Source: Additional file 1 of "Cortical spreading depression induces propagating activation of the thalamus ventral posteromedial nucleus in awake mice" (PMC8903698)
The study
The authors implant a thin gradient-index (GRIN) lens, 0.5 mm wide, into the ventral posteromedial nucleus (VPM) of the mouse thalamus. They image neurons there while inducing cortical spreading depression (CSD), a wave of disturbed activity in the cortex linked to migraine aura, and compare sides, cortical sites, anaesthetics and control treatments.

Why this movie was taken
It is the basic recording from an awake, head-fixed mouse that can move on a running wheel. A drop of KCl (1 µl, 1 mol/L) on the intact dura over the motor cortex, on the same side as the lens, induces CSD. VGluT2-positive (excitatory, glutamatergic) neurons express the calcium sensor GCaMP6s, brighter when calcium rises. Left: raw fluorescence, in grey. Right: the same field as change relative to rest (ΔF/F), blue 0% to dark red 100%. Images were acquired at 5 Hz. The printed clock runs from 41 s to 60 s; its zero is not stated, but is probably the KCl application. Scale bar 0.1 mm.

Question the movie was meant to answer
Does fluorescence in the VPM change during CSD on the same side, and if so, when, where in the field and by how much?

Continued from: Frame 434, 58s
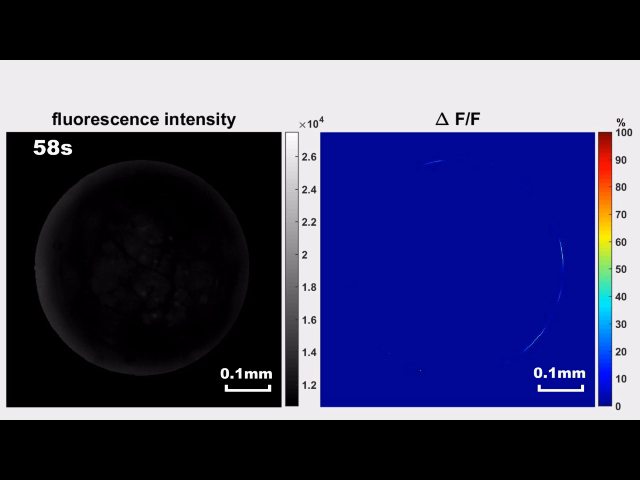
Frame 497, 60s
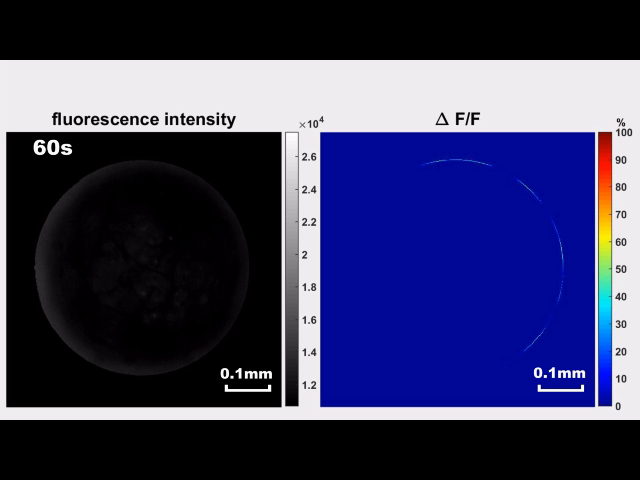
The VPM population stays quiet, and its fluorescence stays below the level at 41 s. From 58 to 60 s no soma or diffuse patch rises above 0%, and raw fluorescence stays about 4% low with no clear recovery or further fall. GCaMP6s usually decays within a few seconds, so a dip held this long would need continued low calcium, as when tonic firing stays suppressed, rather than a lagging sensor. Lost cortical drive, reticular inhibition or lasting hyperpolarisation could each maintain it. Persistent extra blood absorption, a lens offset or a quieter animal could also keep the image dim: in this study's opposite-side recording, fluorescence falls by 5% or more whenever the mouse stops moving. The flickering rim signal shows that slight misalignment remains.

The movie therefore shows one transient of about 12 s, from 44 to 56 s, that crossed the field and roughly doubled fluorescence at its peak before this dim phase. Its brevity still argues against prolonged local depolarisation, but linking it to cortical CSD requires the cortical recording and control treatments, and recovery to rest lies beyond the movie.

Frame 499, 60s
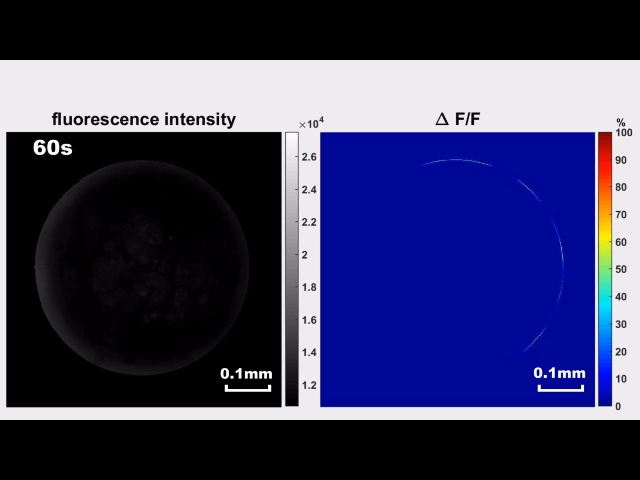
The VPM population has had no time to change: both frames show the same 0.2 s sample, with no soma or diffuse patch above 0% and raw fluorescence as low as before. They therefore add nothing on how long the relay neurons stay quiet.

The rim signal persists to this last sample, which suggests that some offset between lens and microscope remains. A fixed offset or focus change could keep the tissue image dim without any change in calcium, so resting calcium is only possibly lowered. Suppressed tonic firing remains a plausible cause, but testing it would need a ΔF/F scale that extends below 0%, motion correction and a calcium-independent reference signal.

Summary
VPM relay neurons receive facial sensory input and excite somatosensory cortex. Known cortical feedback can enhance or suppress their firing, directly and through the thalamic reticular nucleus (PMC11045850), so a cortical wave could affect them synaptically. GCaMP6s reports their calcium, an indirect sign of firing.

At 41 s the population was near rest, with one soma-sized spot weakly active. Raw fluorescence crept up by about 2% from 42 s, and from about 44 s calcium rose diffusely, reaching about 20% on one side, 12% in the centre and 6% on the far side by 46 s. From 47 s a focal surge grew between that side and the centre and shifted inward, touching the 100% display ceiling from 49.4 s and again at 50.4 s after a small dip. By 52 s the peak lay on the far side, near 95%, while earlier-lit cells were mostly clearing calcium. Far-side tissue faded last, from 53 s to baseline at about 56 s. The field then stayed dim to 60 s. This brief, moving and repeatedly re-brightening activity could be successive synaptic drive or a local front; the movie does not decide.

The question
Yes, VPM fluorescence changes: a transient of about 12 s begins near 44 s and ends near 56 s on the printed clock. Averaged over the field it peaks at about 50%. It starts diffusely, strongest on one side (46 s), becomes a focal surge that moves through the centre (49-50 s) to the far side (52 s), and ends there (54-56 s). The margins on either side of its path respond less. The colour scale clips at 100%, but the unsaturated raw image puts the peak near 110%; most places stay above half their own maximum for about 4 s. The movie answers when, where and roughly how much clearly within this field, but it answers the link to CSD only partly. It has no cortical recording or control, and the clock's zero is unstated. The study's movie of the side opposite the CSD shows only slow whole-field swings of about 6-9% that follow the mouse's movement, so movement of that kind could account for the early glow but hardly for the surge.

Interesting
1. The peak travels at roughly 60 µm/s, within the range of spreading depolarisation, but the response as a whole sweeps the field faster, at about 130 µm/s; calcium waves in mouse cortex moved at about 30 µm/s in one study, which cites 65 µm/s from electrical recordings (PMC7262908). Each area clears within seconds, and the far-side cells brighten more than once. In earlier unit recordings, CSD raised firing of same-side thalamic neurons for 30-150 s (PMC3620066), longer than this event. This could be a short local wave or ordered corticothalamic drive. I am confident of the movement, but not of the cause. Record thalamic DC potential and extracellular potassium, and silence layer 6 during CSD.

2. A weak, nearly field-wide rise precedes the surge by about three seconds. It could be early synaptic input, arousal or movement, or scattered light from an approaching event; my confidence in a separate neural phase is low. Two-photon imaging with simultaneous cortical and wheel recording would separate these.

3. Raw fluorescence at 60 s is at least 4% lower than at 41 s. Relay firing may be suppressed after the event, as happened in some thalamic neurons after CSD (PMC3620066), but blood absorption, lens offset or a mouse at rest could explain a change this small; my confidence is low. Use an unclipped ΔF/F scale, a calcium-independent reference fluorophore, unit recordings and longer imaging.

